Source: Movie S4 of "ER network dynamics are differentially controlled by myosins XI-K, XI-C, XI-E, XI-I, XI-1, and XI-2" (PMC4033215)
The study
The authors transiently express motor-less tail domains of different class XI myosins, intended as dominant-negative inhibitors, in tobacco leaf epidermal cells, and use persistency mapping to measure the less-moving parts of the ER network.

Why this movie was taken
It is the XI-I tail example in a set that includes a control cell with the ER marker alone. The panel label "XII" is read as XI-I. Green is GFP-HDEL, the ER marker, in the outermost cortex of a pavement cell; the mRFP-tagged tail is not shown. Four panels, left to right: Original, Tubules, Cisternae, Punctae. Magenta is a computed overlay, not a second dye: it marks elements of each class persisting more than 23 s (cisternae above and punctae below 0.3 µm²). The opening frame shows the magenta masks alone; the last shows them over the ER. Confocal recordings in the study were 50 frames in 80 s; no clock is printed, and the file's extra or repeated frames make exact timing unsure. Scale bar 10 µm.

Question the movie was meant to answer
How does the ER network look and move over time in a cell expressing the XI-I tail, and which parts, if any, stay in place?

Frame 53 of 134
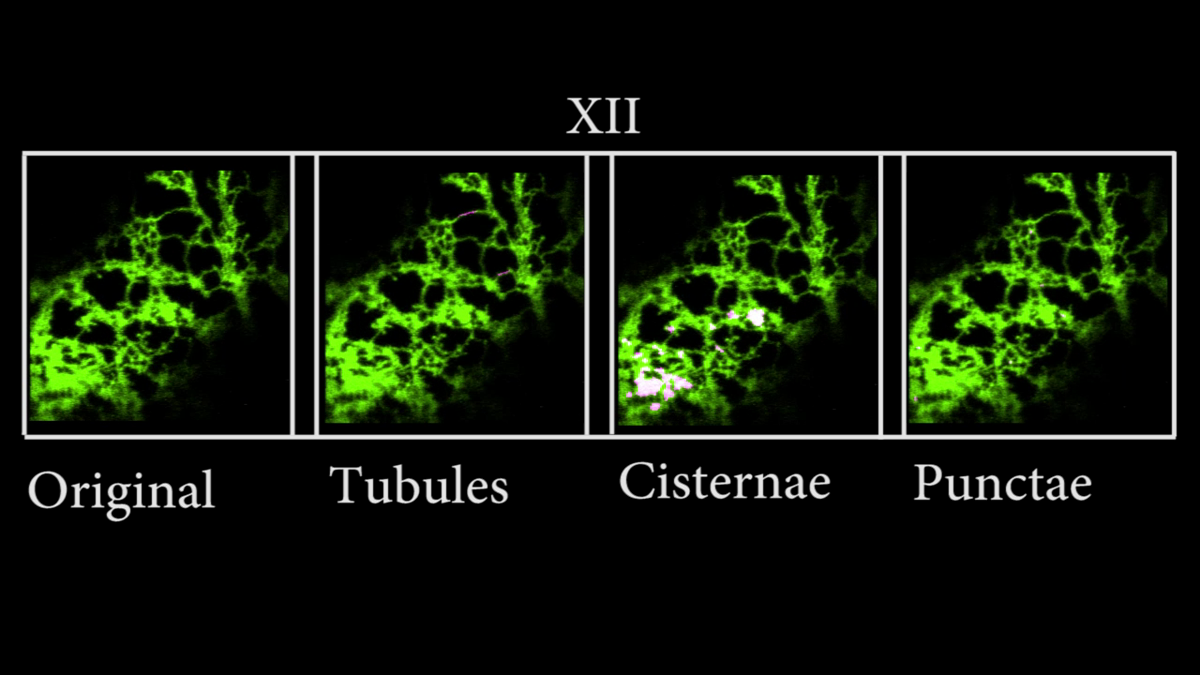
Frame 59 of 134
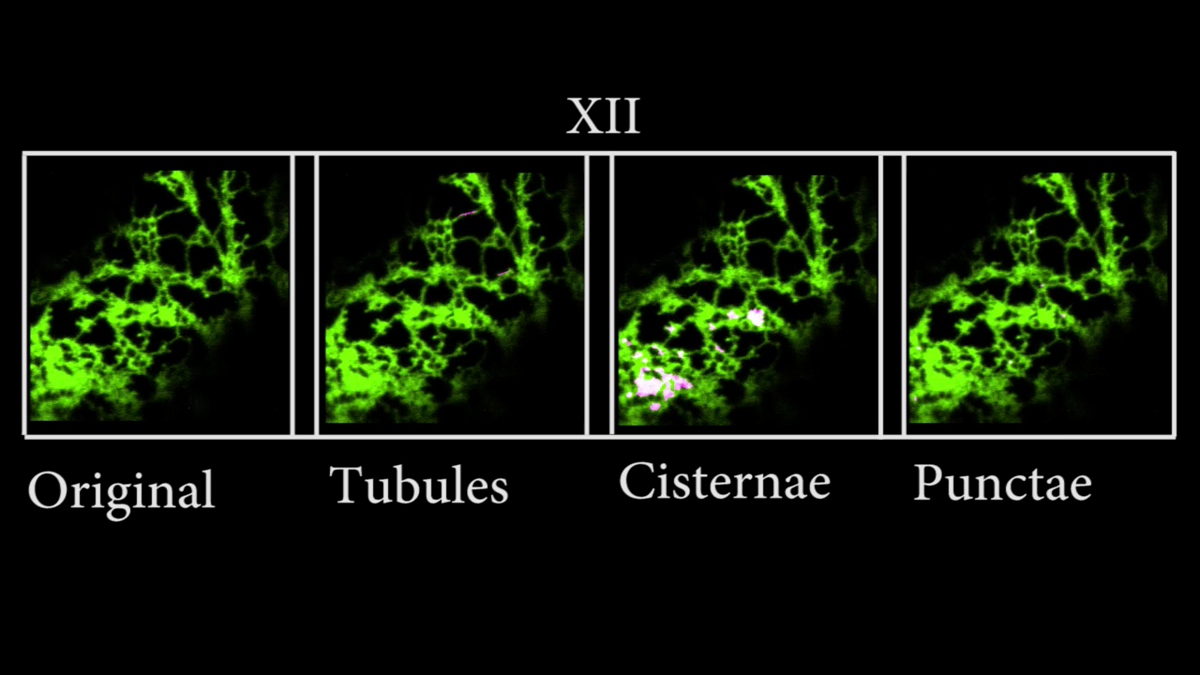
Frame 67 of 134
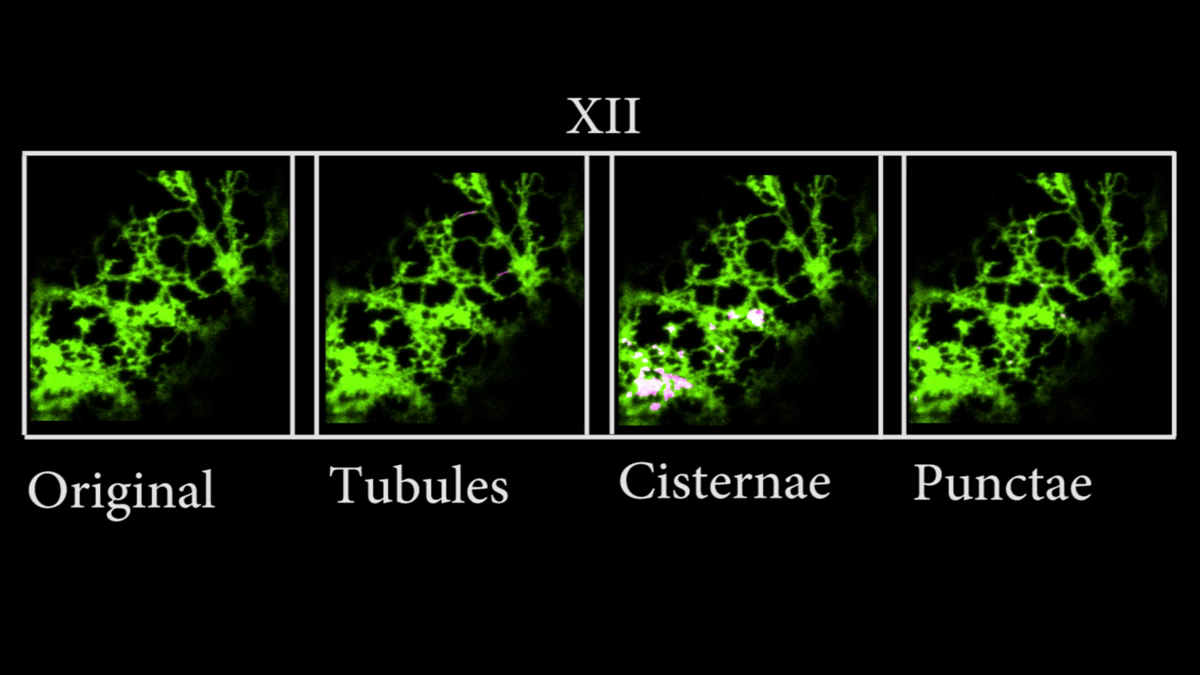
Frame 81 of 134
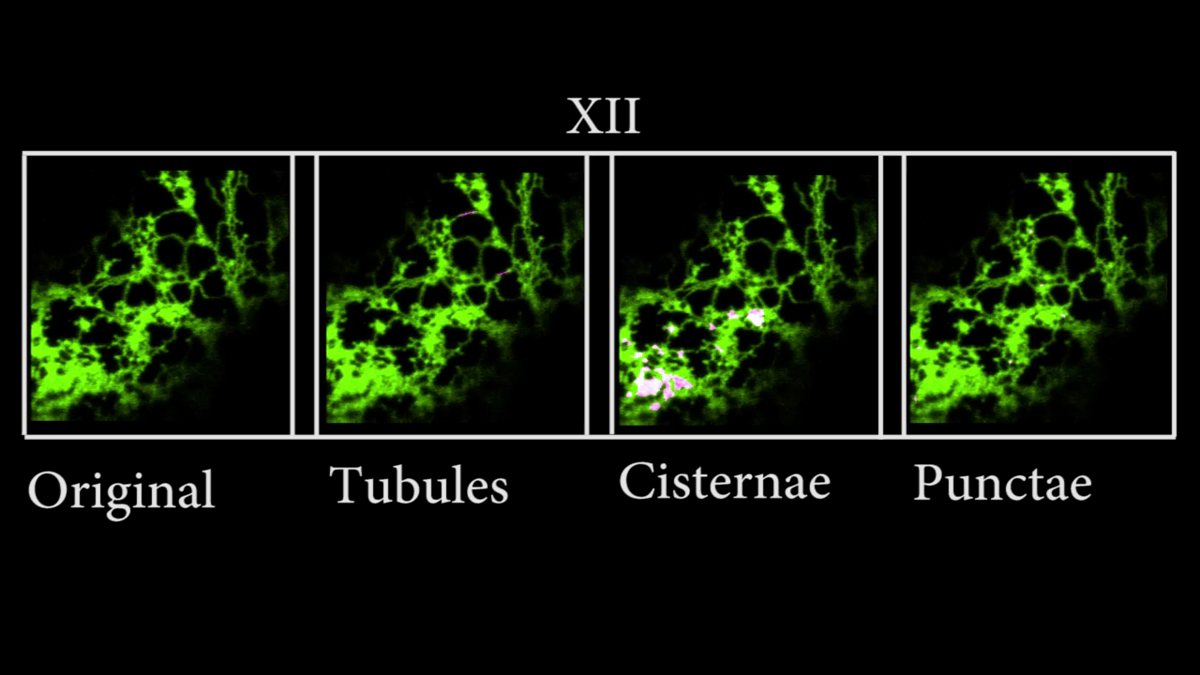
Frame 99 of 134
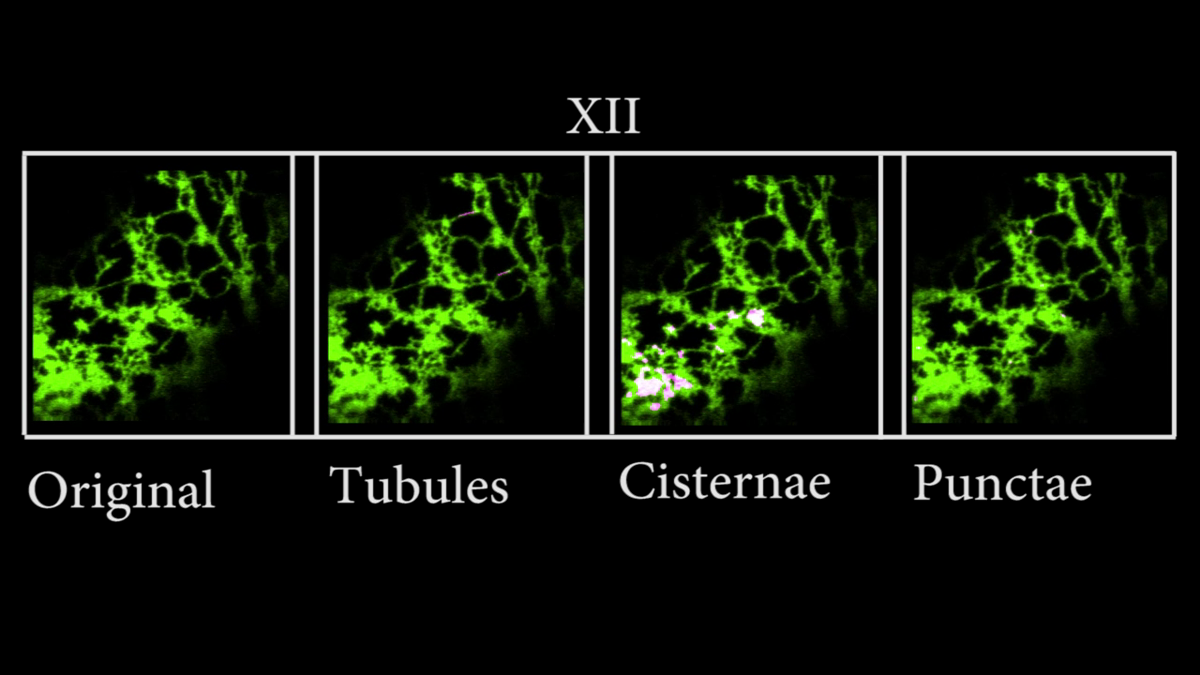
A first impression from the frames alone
A star-shaped sheet island outlasts the sheet it came from. Seen: a peninsula of sheet thins to stalks, and by frame 59 one small persistent cisterna is left as a star-shaped island on slender tubules. It stays close to the same place to the end, while the gaps around it open and merge. Established: ER is continuous, and sheets and tubules interconvert. Inference: an island with little supporting sheet should drain into tubules under tension unless something holds its edges or site, so the hold may belong to a discrete contact site or a sheet-stabilising protein patch and not to sheet mass. A balance of tension from its several tubules could also centre it without an anchor.

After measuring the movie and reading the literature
A small ER sheet island stays put
In one leaf cell, a small patch of endoplasmic reticulum separates from a retreating sheet and stays within about a micrometre of the same spot for about a minute on two thin tubules; similar long-lasting small patches were found in all six movies checked, and the source paper already maps this one.

Whether this island is anchored cannot be tested here: no contact-site marker, no laser cut, and the one mechanical test I could run failed its control.

What is seen is simple. In one XI-I tail cell a bridge of ER sheet loses area during frames 31-45, breaks into strands, and leaves a small star-shaped cisterna by frames 57-59. It is present in 40 of 40 distinct images from frame 55, about a minute, shifting 0.7-0.9 um and shrinking from about 2.5 to 1.9 um2. Two tubules join it, not several; one of them falls below the stricter threshold in some images. The images are not frozen: 52 distinct ones, each shown twice.

'Same place' needs care. The field edge slides about 0.66 um, probably from drift alignment, and relative to seven other small bodies the star moves 0.4-1.3 um. It lingers; it is not rigidly fixed.

The two tubules meet at a bend, so equal tension should pull it to the lower right; it creeps lower left. That hints at a third force, but 29-46% of ordinary three-way junctions look as unbalanced, so the hint carries little weight.

Small persistent bodies occurred in all five other movies opened, control included (5 to 9 each, 8 here). So persistence is not special to the XI-I tail. Birth from a larger ER area was rarer: 5 of 19 late-born bodies, 2 of 5 here, 3 of 5 in XI-A, 0 of 9 in the other four, control included. Most small isolated bodies are not followed for 23 s (40 of 48 here), so choosing one survivor is also a selection.

The source paper already maps this island as a persistent cisterna, counts and sizes such objects in Figs 7 and S3, and speaks of potential anchor sites. Its Fig. 3 marks no persistent tubule at the island. The nearest paper opened beyond it, PMC5216105, describes static cisternae and nodes, the nodes also called static islands. PMC5100027 places SYT1 on stationary tubules and cisternae. What remains new is only the history of one island as its sheet retracted.

My estimate is 50% for some physical attachment and 30% for an ER-plasma membrane contact, both inferred. Co-imaging SYT1 or VAP27 and cutting each tubule would decide. It is a new case of a known kind, of low interest.

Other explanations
1. Sheet-stabilising protein patch without an anchor: about 20%. For: area is kept and lost only slowly. Against: does not by itself explain position. Untested, no marker.
2. Passive: unequal tensions plus slow drag: about 20%. For: slow drift, motion relative to neighbours, ordinary junctions similarly unbalanced. Against: a two-tubule bend needs drag or a third force.
3. Top of a larger body or tubule below the plane (2-3 um optical section): about 10%. For: single plane, saturated core. Against: sharp edge and dark surround after frame 57, unlike the blurred control body.
4. Alignment making a moving object look still: not the whole cause, since neighbours rearrange in the same aligned frames, but it limits absolute position.
5. Selection: we picked one survivor. In this movie 40 of 48 eligible small isolated bodies were not tracked for 23 s, so survival of one needs no special site; tracker losses inflate that number.

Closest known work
PMC4033215 (source, opened): same island in the mask; anchor idea stated; no island history.
PMC5216105 (review, opened, passages; nearest): static nodes (0.1-0.3 um2) and static cisternae (over 0.3 um2), the nodes also met in optical trapping as 'static islands or nodes', with ER wrapped around them. Same class and inference; left as new is only one island watched as its parent sheet retracts.
PMC7094074 (opened, passages): remodelling around fixed nodes.
PMC5100027 (opened, passages): SYT1 on stable spots of stationary tubules and cisternae in N. benthamiana; a candidate anchor, different geometry.
PMC8355327, PMC11494354 (search openings only): tension and network models in animal ER.

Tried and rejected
Tubule-angle balance as a test of anchoring: island resultant 0.77, but clean three-way junctions in four movies have medians 0.60-0.74. A first, looser junction control gave 0.79-0.89, also against the test. Patch cross-correlation for local drift: disagreed with the track. My reading that the site dissolved into tubules and re-condensed: not supported, thick spot remained. Automatic field-edge detection caught the white box and was replaced by a profile. Sheet-retraction birth as a general rule: only 5 of 19 late-born bodies, 0 of 2 in control.

